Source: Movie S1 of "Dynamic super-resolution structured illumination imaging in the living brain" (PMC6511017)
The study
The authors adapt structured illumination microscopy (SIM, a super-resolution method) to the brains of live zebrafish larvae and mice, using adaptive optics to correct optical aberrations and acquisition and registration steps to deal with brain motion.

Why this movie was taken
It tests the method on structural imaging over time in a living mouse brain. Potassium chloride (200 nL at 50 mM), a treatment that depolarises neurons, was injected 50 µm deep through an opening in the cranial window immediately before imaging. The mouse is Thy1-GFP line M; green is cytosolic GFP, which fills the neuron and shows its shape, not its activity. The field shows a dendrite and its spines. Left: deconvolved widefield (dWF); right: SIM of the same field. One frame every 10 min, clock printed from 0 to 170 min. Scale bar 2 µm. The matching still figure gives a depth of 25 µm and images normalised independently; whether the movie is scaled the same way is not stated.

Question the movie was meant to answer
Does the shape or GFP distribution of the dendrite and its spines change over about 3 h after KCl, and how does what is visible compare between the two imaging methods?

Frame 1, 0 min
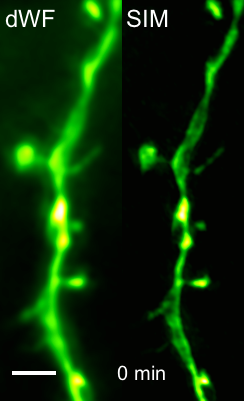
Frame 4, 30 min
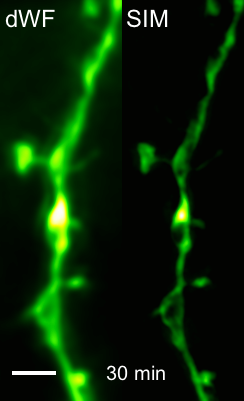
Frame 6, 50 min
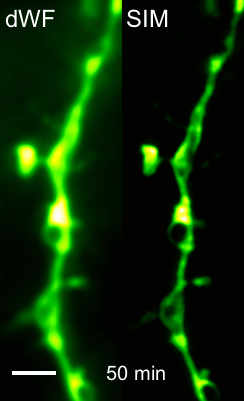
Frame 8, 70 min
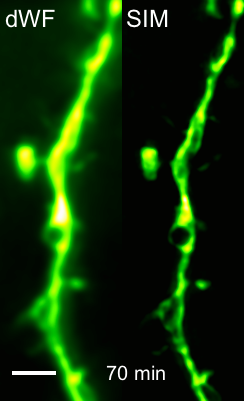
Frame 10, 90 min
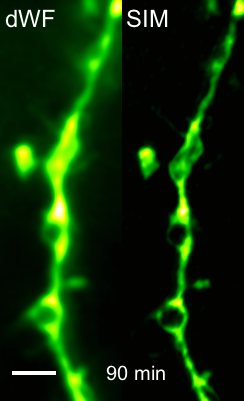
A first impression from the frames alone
Micron-scale GFP-excluding compartments open, close and reopen at fixed sites, each on its own schedule. Seen: the mid-shaft cavity rounds up by 50 min, stays near 1 µm to about 130 min, then narrows. The upper one is present at 40 min, gone at 50 min, and round again at 130-150 min at nearly the same place. The lower one is subdivided at 70 min, round at 90 min, thinly rimmed at 110 min and widest at 170 min. dWF shows the larger ones. Known: cytosolic GFP is excluded from membrane-bound lumens, and normal dendritic mitochondria are usually thinner than these cavities. Inference: cycling vacuoles, macropinosome-like or endosomal bodies, or swollen ER or mitochondria could do this. Because the sites are out of step, a single tissue-wide osmotic or focus change is a poor sole explanation, although a tilting dendrite could bring different sites into focus at different times.

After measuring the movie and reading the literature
Dark pockets in one dendrite swell over hours
After a potassium injection, two of two clearly trackable dark pockets in one living mouse dendrite became rounder or larger and never closed, while one weaker pocket seemed to vanish and return; the authors already suggest that such pockets are swollen mitochondria.

What cannot be tested comes first: there is no organelle marker, z-stack, second dendrite or deposited untreated series. Identity, KCl dependence, and swelling versus movement through focus remain inference. Everything here is one dendrite in one movie.

Micron-scale pockets lacking GFP are there, but 'open, close and reopen' is not a general description. Of three readable sites, two never close. The mid pocket is a gap from the start, rounds up by 50 min and keeps an inner height of 0.78-1.0 µm to 170 min. Its late narrowing is weak, because similar widths occur earlier. The low pocket is found in 18 of 18 frames and grows, unevenly, from 0.38 to 1.05 µm. So 2 of 2 trackable pockets round up or enlarge, on different time courses.

The upper site is the only candidate for reopening (1 of 3). Raw values show a partly rimmed pocket at 40 min, no outer rim at 80, and a pocket at 130 bounded on three sides. But strict closure was met in only 1 of 18 frames (150 min), the centres lie about 0.55 µm apart with under 1 px of frame drift, and dWF never confirms it. It could be a different or moved organelle, or a notch. The hollow facing the large spine could not be followed, and the gap by the lowest spine was not measured.

The mid pocket is clear in dWF from 50 min; the low one only intermittently, with the all-round dWF test passing in 5 of 18 frames. Reconstruction artefact is unlikely for these, but dWF does not test focus. The SIM section is 0.45 µm and the published projection 1.6 µm. SIM sharpness falls between 100 and 110 min just as the low pocket's apparent size jumps, and that size drops again at 120 min. Outer width showed no steady bulging.

The best inference is enlargement of GFP-excluding organelles, probably mitochondria. That is the source paper's own suggestion: dark regions 'likely' swelled mitochondria, with the low pocket arrowed as highly dynamic in Fig. 4E and the dWF series in Fig. S7. The authors also report minor baseline changes consistent with organelle motion.

Nearest other work opened, PMC3137632, shows reversible, recurrent whole-dendrite beading in vivo. What remains new is void sizes, different timing at two sites, and one weak reopening. The second movie cannot test any of it. This is mostly the published result.

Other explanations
1. Objects moving or tilting through focus: about 20% as main cause, likely a contributor. Needs z-stacks, not available. For: section 0.45 µm, projection only 1.6 µm; SIM sharpness falls from 0.092 to 0.082 between 100 and 110 min, when the low pocket changes from 0.72 to 0.96 µm; upper pocket returns about 0.55 µm away; low size fluctuates. Against: mid stays visible throughout, and dWF sharpness stays within 0.0165-0.0187, though that measure is insensitive to local tilt.
2. Endosomal/macropinosome-like vacuoles or swollen ER: about 15%. For: round, thin-rimmed, micron-sized; neuronal ER can fragment reversibly (PMC2668765). Against: no evidence specific to them; untested.
3. Space outside the neuron (a loop, notch or filopodium round another process): about 10% for mid/low, more for upper, which is open-sided at 40 and 130 min. For mid: thin faint left rim, eccentric position. Needs membrane label or EM.
4. SIM reconstruction artefact: under 5% for mid, about 5% for low, not excluded for upper or the fine subdivisions, which dWF does not confirm. The printed SIM and dWF figures match the movie but share its data, so they are not independent.
5. Display scaling or repeated frames: frames all differ (mean difference 2.4-5.5); figures are independently normalised, so brightness and rim-threshold comparisons between times are weak.

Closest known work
Nearest: PMC6511017 (opened), the source: same dendrite and voids, attributed to swollen mitochondria. Left as new: only void sizes, different time courses of mid and low, and one weak vanish-and-return event.
PMC3137632 (opened, passages): in vivo two-photon; dendrites bead with spreading depolarisation, recover within 3 min and bead again. Same: reversible, recurrent change in cortical dendrites. Differs: whole-dendrite beads, minutes, ischaemia model, no organelle voids.
PMC12502544 (opened, passages): long-lasting excitotoxic beading; cites depolarised mitochondria with beads in culture. No resolved voids.
PMC2668765 (opened, passages): reversible NMDA-driven ER fission. Different organelle marker and no micron voids.
PMC4011844 (opened, passages): non-recovering beading on oxygen/glucose deprivation.
PMC9259543 and PMC10902105 (opened, passages): nothing on such voids. Greenwood 2007 (mitochondrial dysfunction and dendritic beading) seen only as a citation, not opened.

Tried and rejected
Hole filling and the first ray test missed pockets obvious by eye with faint left walls, so their blanks do not count as absence. A check also used a dWF offset 1-3 px too small. The looser ray test fixed on exterior concavities at the hollow site and found few dWF minima. Upper line profiles were unreliable. In a check some low horizontal profiles (140-160 min) jumped to y 330, outside the pocket, and were not used. Bottom-hat fails on large voids (low 0.15 at 170 min, when plainly visible) and had control values up to 0.56. Outer-width measurement was noisy and showed no steady widening at mid or low (low 1.53 µm at 0, 0.98 at 140-150, 1.46 at 170), so outward bulging is not shown. PMC3225723 was unavailable; all ten searches were used.

